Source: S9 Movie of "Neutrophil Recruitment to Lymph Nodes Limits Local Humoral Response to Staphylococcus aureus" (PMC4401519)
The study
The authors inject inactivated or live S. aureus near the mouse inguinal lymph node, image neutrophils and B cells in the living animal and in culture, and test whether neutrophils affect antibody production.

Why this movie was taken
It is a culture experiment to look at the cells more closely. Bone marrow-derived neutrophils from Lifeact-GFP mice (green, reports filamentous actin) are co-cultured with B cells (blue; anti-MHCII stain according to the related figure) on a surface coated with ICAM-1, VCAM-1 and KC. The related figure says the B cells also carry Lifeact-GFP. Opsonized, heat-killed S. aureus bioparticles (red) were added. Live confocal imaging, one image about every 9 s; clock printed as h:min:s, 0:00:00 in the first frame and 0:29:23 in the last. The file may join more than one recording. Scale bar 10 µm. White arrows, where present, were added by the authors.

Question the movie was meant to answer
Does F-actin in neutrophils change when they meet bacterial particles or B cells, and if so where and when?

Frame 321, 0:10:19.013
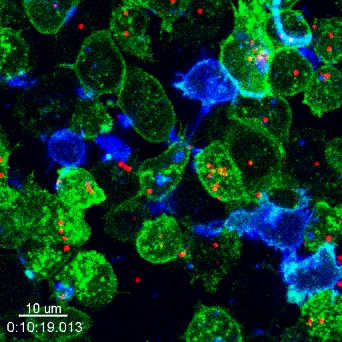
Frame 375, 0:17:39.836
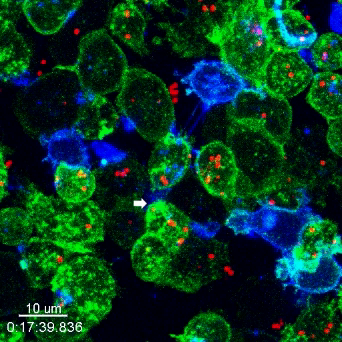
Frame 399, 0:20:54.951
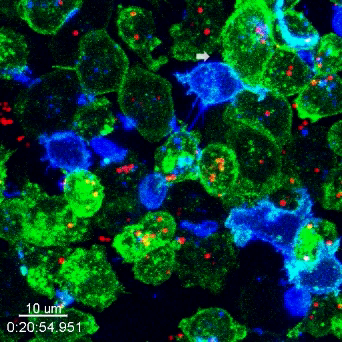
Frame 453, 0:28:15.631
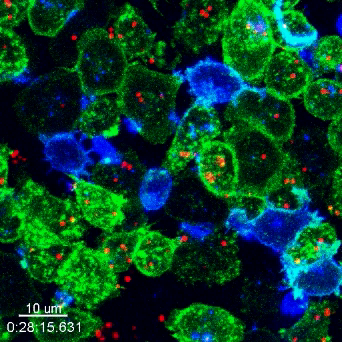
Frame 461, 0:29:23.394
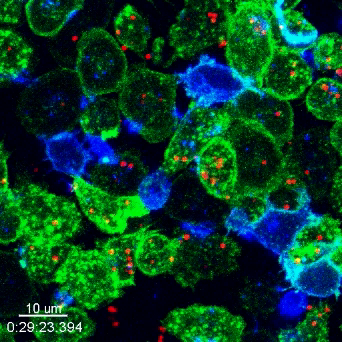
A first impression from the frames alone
A neutrophil carries MHCII signal and bacterial particles together in one internal cluster. The large neutrophil shows a compact internal group of particles overlapping MHCII signal at 7:29 and still at 28:15. It is present before the neutrophil presses broadly on the spiny cell, so that contact is not its source. Many other loaded neutrophils hold particles with little MHCII overlap, which argues against simple bleed-through. One inference is that the cell ingested bacteria together with MHCII-bearing membrane from an earlier B-cell contact, so both share a compartment. Two artefacts are equally plausible: protein A on S. aureus can bind the Fc of some antibodies, and Fc receptors could take up anti-MHCII with opsonized particles. Either would affect how MHCII on neutrophils is read here.

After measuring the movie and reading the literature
One phagocyte holds bacteria beside MHCII signal
In a culture of neutrophils, B cells and killed bacteria, one large actin-rich phagocyte carried bacterial particles beside a patch of MHCII antibody signal for over 20 minutes; the patch was there before it pressed on the nearby MHCII-positive cell, but where the signal came from could not be tested.

The question was whether a large actin-rich cell in the second recording carries MHCII signal and bacterial particles together, and whether that means it ingested bacteria with B-cell membrane.

The tests that would settle the meaning cannot be run here: there is no z-stack, no neutrophil marker, no B-cell membrane reporter, no isotype control and no culture without B cells. No acquisition was seen.

The observation itself holds for one cell. Blue signal comes into view inside it at frame 293 and particles at 295, before it presses on the spiny MHCII-positive cell, and the pair stays to the end. Tracked independently, red and blue travel about 8 um together over 82 images (r=0.90 in y). About 79% of bright red lies on blue against 40% after shifting. Overlap beats the average shift in all 82 images but the best of twelve shifts in only 58, and centroids lie about 0.7 um apart. So the signals are adjacent and partly overlapping, not demonstrably in one compartment.

Simple artefacts are unlikely. None of 315 free-particle detections was blue, against 83% of 135 in the target, and MHCII-bright areas carry almost no red. The particles lack protein A. In the first recording 0.1% of in-cell detections were blue, so the antibody does not simply ride in on particles, although particle clumping and display differ between recordings.

It is a minority pattern: in one frame about 4 of roughly 18 loaded cells show blue abutting particles (by eye), and about 90% of blue puncta in other cells are not beside particles. Fig 4E shows a similar cell, uncommented.

My best explanation, at about even odds, is uptake of antibody-labelled MHCII-positive fragments, which litter this culture, perhaps helped by Fc receptors. Antibody-driven transfer into neutrophils is known, as are HLA-II transfer from monocytes and neutrophil biting of B-1a cells. Two rivals stay open. Antibody may have entered without membrane. Or the cell may be a monocyte or macrophage with its own MHCII: the selection lists no such marker, the cell is large, and a large cell in the first recording had faint blue specks before feeding.

What is left as new is small: MHCII signal beside phagocytosed bacteria in one phagocyte, source unknown. Practically, MHCII signal inside green cells here should not be read as neutrophil expression or B-cell transfer without Fc block, a neutrophil marker and a genetic membrane reporter.

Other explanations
1. Anti-MHCII taken up by Fc receptors without donor membrane (about 20%). For: live staining, rabbit-IgG-opsonized particles, no Fc block found in passages read. Against: free particles and freshly eaten particles in recording 1 lack blue; slow uptake over 2 h is not excluded.
2. A contaminating monocyte or macrophage with its own intracellular MHCII, or autofluorescence (about 25%). For: unusually large cell; negative selection lists B220, CD38, CD138, CD11c, CD4, CD8 and no monocyte or macrophage marker; second reticular blue region; a large cell in recording 1 had faint internal blue specks before feeding. Against: no MHCII rim. Untested: no Ly6G stain.
3. Out-of-plane or surface-stuck object (about 3%). Co-movement speaks against a separate object; an object stuck to the cell is not excluded.
4. Protein A binding the antibody (about 1%): Methods say Wood 46 without protein A; 0 of 315 free detections blue.
5. Bleed-through (about 1%): rejected by free particles and MHCII-bright areas.

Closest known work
Nearest, PMC3777198 (opened, passages): CD8 passes from T cells to neutrophils through anti-CD8 and Fc-gamma receptors and is quickly taken inside. Same: antibody-tagged molecule entering neutrophils. Differs: human blood, flow cytometry, CD8, no bacteria.
PMC4892539 (opened, passages): stained HLA-II passes from monocytes to neutrophils. Differs: human; B cells not tested; no bacterial cargo.
PMC12187842 (opened, passages): mouse neutrophils nibble live B-1a cells in 2 h co-culture with Fc block, some signal intracellular. Differs: dye, not MHCII; no bacteria beside it.
PMC3022012 (opened, passages): macrophages take rituximab from B cells in puncta that later reach large vacuoles. Differs: macrophage, no bacteria.
PMC2430030 (abstract only): mouse neutrophils present class II-restricted antigen; not transfer.
Left as new: only the sight of MHCII signal beside phagocytosed bacteria in one phagocyte, source unknown. I found no such report in 8 searches, which covered titles and abstracts only.

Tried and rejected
- Bleed-through and direct antibody binding to particles: rejected. Protein A: rejected from Methods.
- Broad contact with the spiny cell as the original source: rejected by timing; a small later gain is not excluded.
- Exact co-localisation: not supported in 24 of 82 images.
- Catching a transfer live in the central phagocyte: it already held blue puncta at frame 245.
- Fall of the cluster's red (about 27,000 to 12,000): not interpreted, as focus and bleaching cannot be separated from degradation.
- Patch size in a check merged with the MHCII crescent; replaced by a check (about 280 px, rough). First particle script failed; rerun as a check. Shared-window tracking replaced by independent tracking.

